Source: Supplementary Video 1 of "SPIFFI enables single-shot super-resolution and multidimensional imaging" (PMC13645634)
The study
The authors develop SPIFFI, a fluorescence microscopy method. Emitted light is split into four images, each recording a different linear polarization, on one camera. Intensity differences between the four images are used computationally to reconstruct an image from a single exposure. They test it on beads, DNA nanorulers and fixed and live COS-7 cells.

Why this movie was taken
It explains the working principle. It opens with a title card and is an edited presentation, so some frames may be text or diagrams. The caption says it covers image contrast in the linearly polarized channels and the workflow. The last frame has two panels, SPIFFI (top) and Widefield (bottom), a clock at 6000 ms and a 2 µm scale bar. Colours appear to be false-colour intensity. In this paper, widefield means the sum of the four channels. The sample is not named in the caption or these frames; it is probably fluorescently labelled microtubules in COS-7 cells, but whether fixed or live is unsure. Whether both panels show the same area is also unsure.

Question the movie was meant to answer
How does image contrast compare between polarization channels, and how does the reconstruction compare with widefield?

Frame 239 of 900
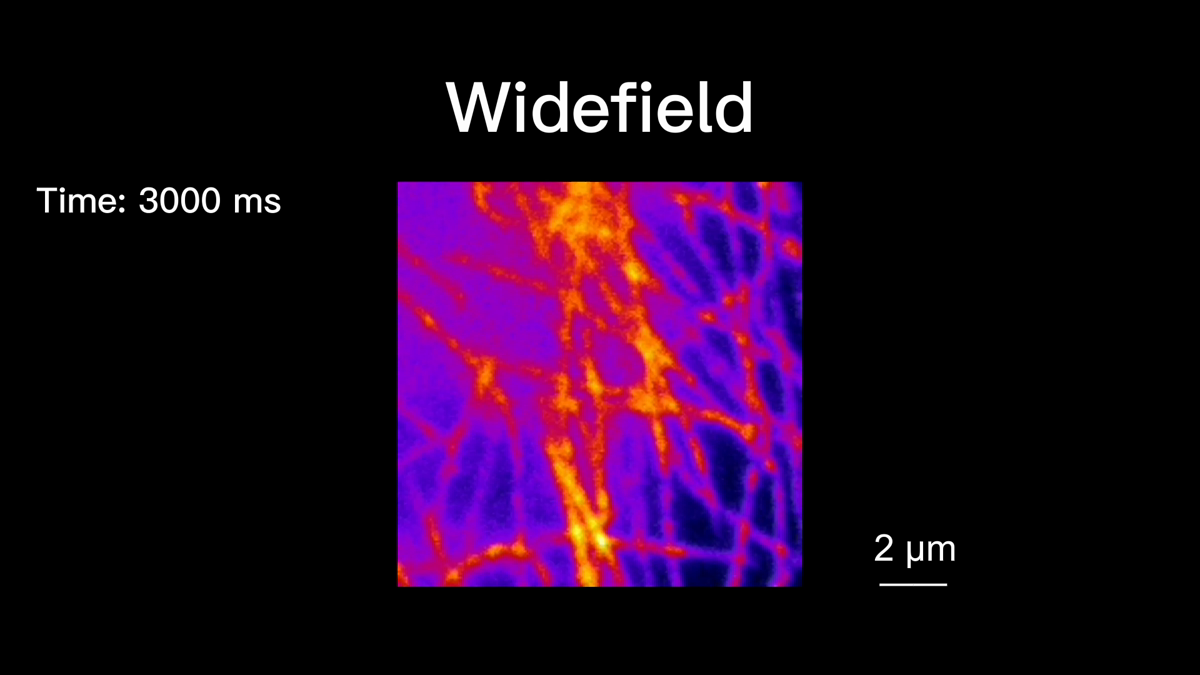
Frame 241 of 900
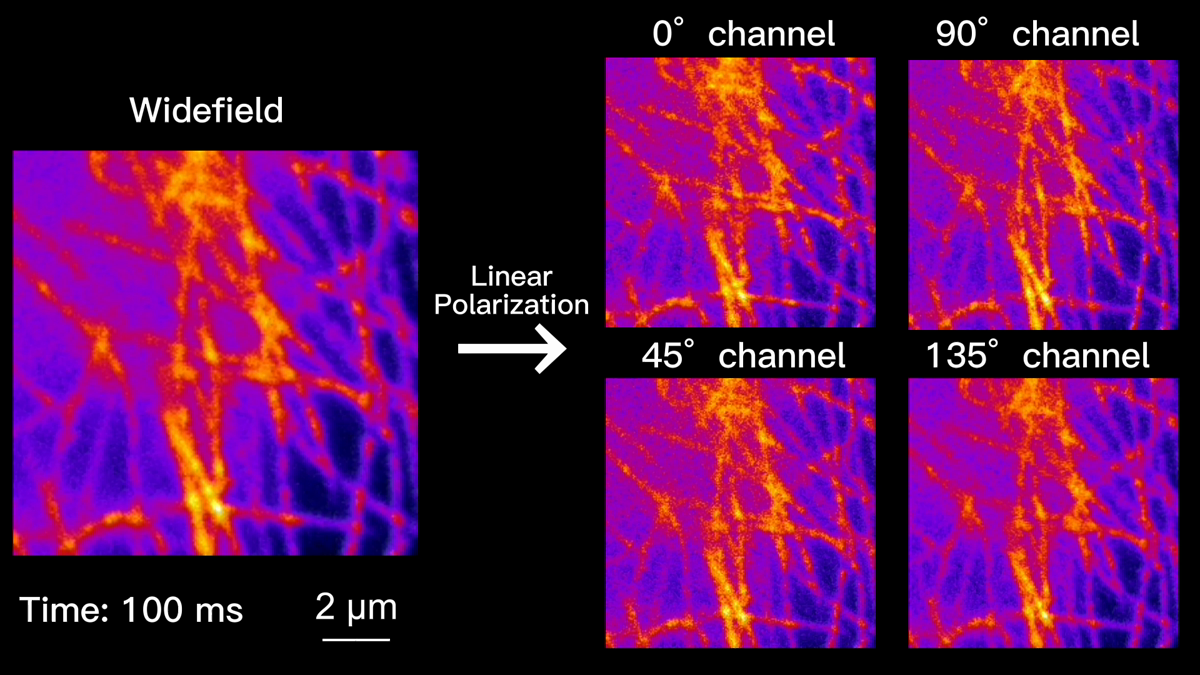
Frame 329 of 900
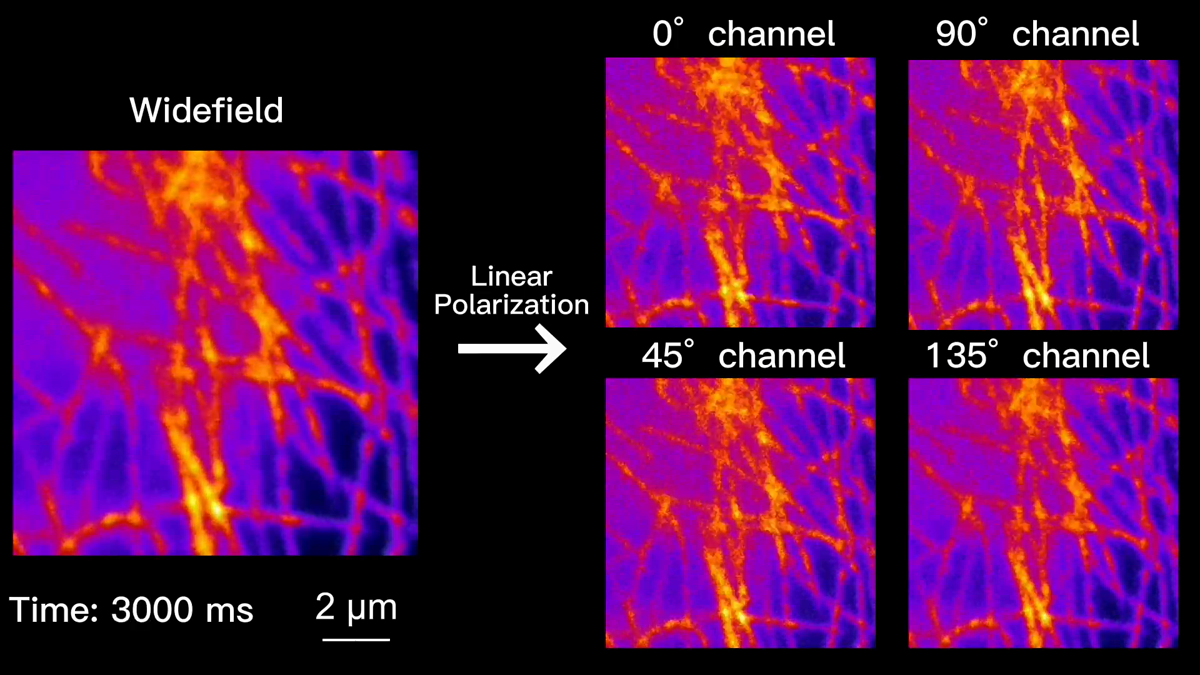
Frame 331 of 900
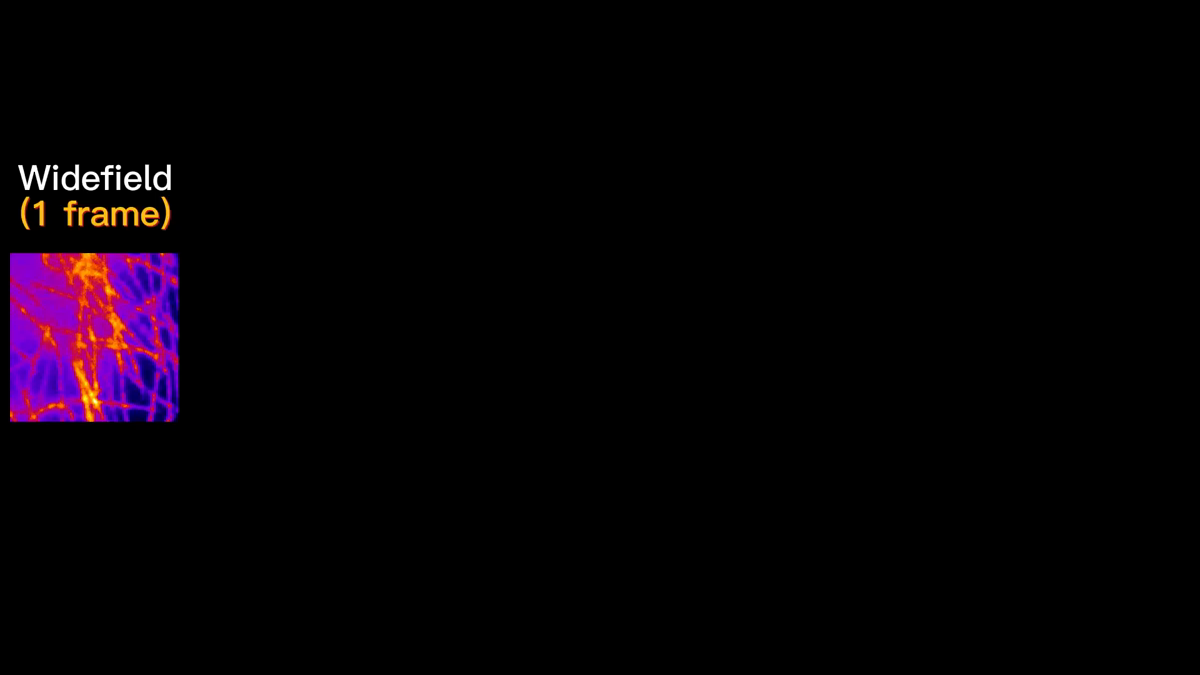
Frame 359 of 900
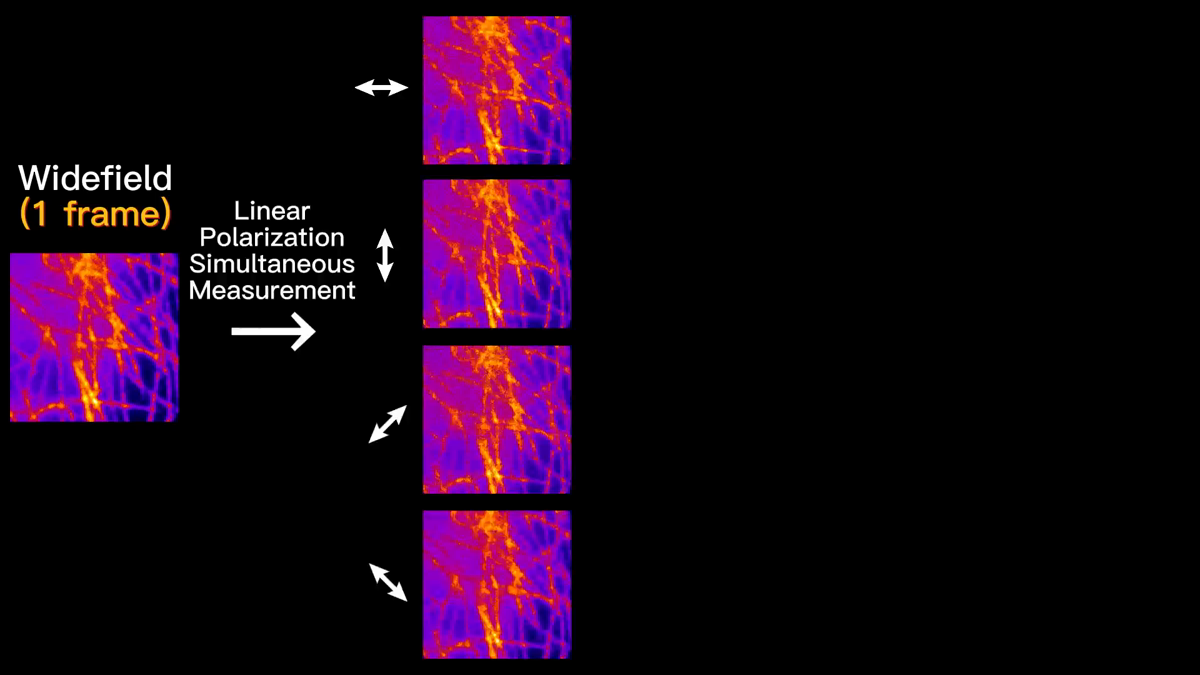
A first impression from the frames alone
Filaments change width, not total light, between polarization channels. Seen: the tract's long strands separate best at 90° and the crossing strands at 0°. Earlier measurement over the series put strands about a fifth narrower in the parallel channel, with fitted total light hardly different. Established: dyes held at a fixed angle on a filament should shift total light between channels, whereas a high-aperture lens generally stretches a polarized channel's blur along its own axis, even for freely tumbling dyes. Inference: much of the usable difference between channels may be direction-dependent blur and not molecular orientation. A method resting on that could work on rotationally free labels, but might resolve strands unequally by direction. Separate display scaling limits confidence.

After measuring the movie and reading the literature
Two of four polarization channels sharpen aligned strands
In one field of view, strands look narrower in whichever of the 0° or 90° channels has its polarization along them, while their total light changes little, as optics predicts for freely tumbling dyes and as the paper largely already shows; the two diagonal channels lack the matching effect.

Labelled strands, probably microtubules, look different in the four polarization channels of this explanatory movie. Either dyes point in a fixed direction along a strand, or the lens blurs each polarization differently.

What could not be tested comes first. There are no calibrated counts, rotated samples or same-session beads, and no other movie shows raw channels. Everything below is one field of one cell. The one internal replicate, the diagonal pair, failed.

For the 0° and 90° channels the observation holds. Strands within 30° of horizontal were narrower at 0° in 5 of 5 orientation bins (676 points), and those within 30° of vertical were narrower at 90° in 5 of 5 (1,469 points). Near the axes the widths were about 300 nm against 370 nm. Width varied with direction by 0.196 in log amplitude, integrated light by 0.041 with an interval touching zero, so about five sixths of the peak difference is blur. A Fourier test agrees: the difference is small for coarse structure and grows for fine structure. Planted light changes were recovered. Light is not perfectly flat, however: a second term reached 0.07 in two of three thirds, and coarse structure cannot exclude an effect near 0.06.

The cause is inferred. For free dyes and a 1.49 NA lens, at an assumed 600 nm, theory predicts equal light and a variance difference near 0.0098 µm²; the movie gives 0.0096-0.0098. A planted blur of that size gave a larger ridge effect than measured, so agreement is only to about a quarter. Opposite astigmatism in the two arms remains possible.

This is largely the paper's own point. It names narrower polarized blur as the first source of resolution, simulates and images it for free dipoles, shows elliptical resolution per channel and reports mostly low polarization for immunolabelled microtubules. It also reports the final reconstruction as nearly isotropic, which answers the worry about unequal resolution. I did not find the split between width and light on filaments.

The departure is the 45° and 135° pair, which should show the same effect on diagonals: -0.55 px² against 4.9 px², although a planted diagonal blur is recovered. It shows a small horizontal/vertical effect instead. A near-quarter-wave phase delay would do this, and the paper lists delay as an error source, but astigmatism or processing could too. Raw bead images from the same session would decide.

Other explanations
1. Dyes at a fixed angle to filaments: would shift total light at all frequencies. The area term is about 0.04-0.09 in amplitude, while planted 0.30 is recovered. About 5% as main cause; a minor contribution is not excluded.
2. Separate display scaling or colour inversion: acts alike on all directions, cannot reverse sign between horizontal and vertical strands. Below 2%.
3. Opposite astigmatism, focus or processing differences in the 0° and 90° images: predicts the same width pattern with equal light, and would also explain why the diagonal pair lacks it. About 13%; not excluded by this movie. Supplementary Fig. 8's beads and simulation, showing axis-aligned elongation, argue against it.
For the missing diagonal effect: (a) uncorrected phase delay between 0° and 90° light, making the diagonal channels near-circular analysers; observed fraction -0.11 to -0.14 of the expected effect, i.e. near a quarter wave: about 45%. (b) astigmatism or focus in the arms: about 30%. (c) processing, labelling or display: about 25%. Lack of structure is unlikely: signal-to-noise in the 45° and 135° channels was 31 or more on both diagonals at 0.08-0.10 cycles/px, and a planted diagonal blur was recovered. But only 34 ridge points lie in the 45° bin against 344 in the 135° bin.

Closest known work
Nearest: PMC13645634 (the source, opened). Same mechanism stated, simulated for free dipoles, and shown on beads and as direction-dependent resolution on microtubules. Left as new: only the split of width and light by filament angle in this one clip, and the missing diagonal effect.
PMC8758668 (4polar-STORM, passages read): four-channel splitting, detection NA lowered to 1.2 because high NA biases wobble estimates; single-molecule intensity ratios, not strand widths.
PMC9637731 (passages read): commentary on polarization-modulation super-resolution; not the same effect.
Seen in searches, not opened: PMC13578705, PMC6795901, PMC13085018, PMC9304265, PMC13766257.
Elongation of a linearly polarized high-aperture focus along its polarization is established knowledge.

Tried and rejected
Direct matching to standard colour maps left large residuals; a refined Fire-like map was used, still with a mean colour residual near 7. Two scripts failed and were rerun. Rejected as causes: display rescaling, noise (time-half cross-spectra), slow drift (thirds), absent diagonal structure, blindness to light changes (planted modulation). Not rejected: opposite astigmatism between arms. Other movies show widefield, SPIFFI or derived maps only. Seven literature searches in open papers cannot prove absence. In a check one of the two frames was black.

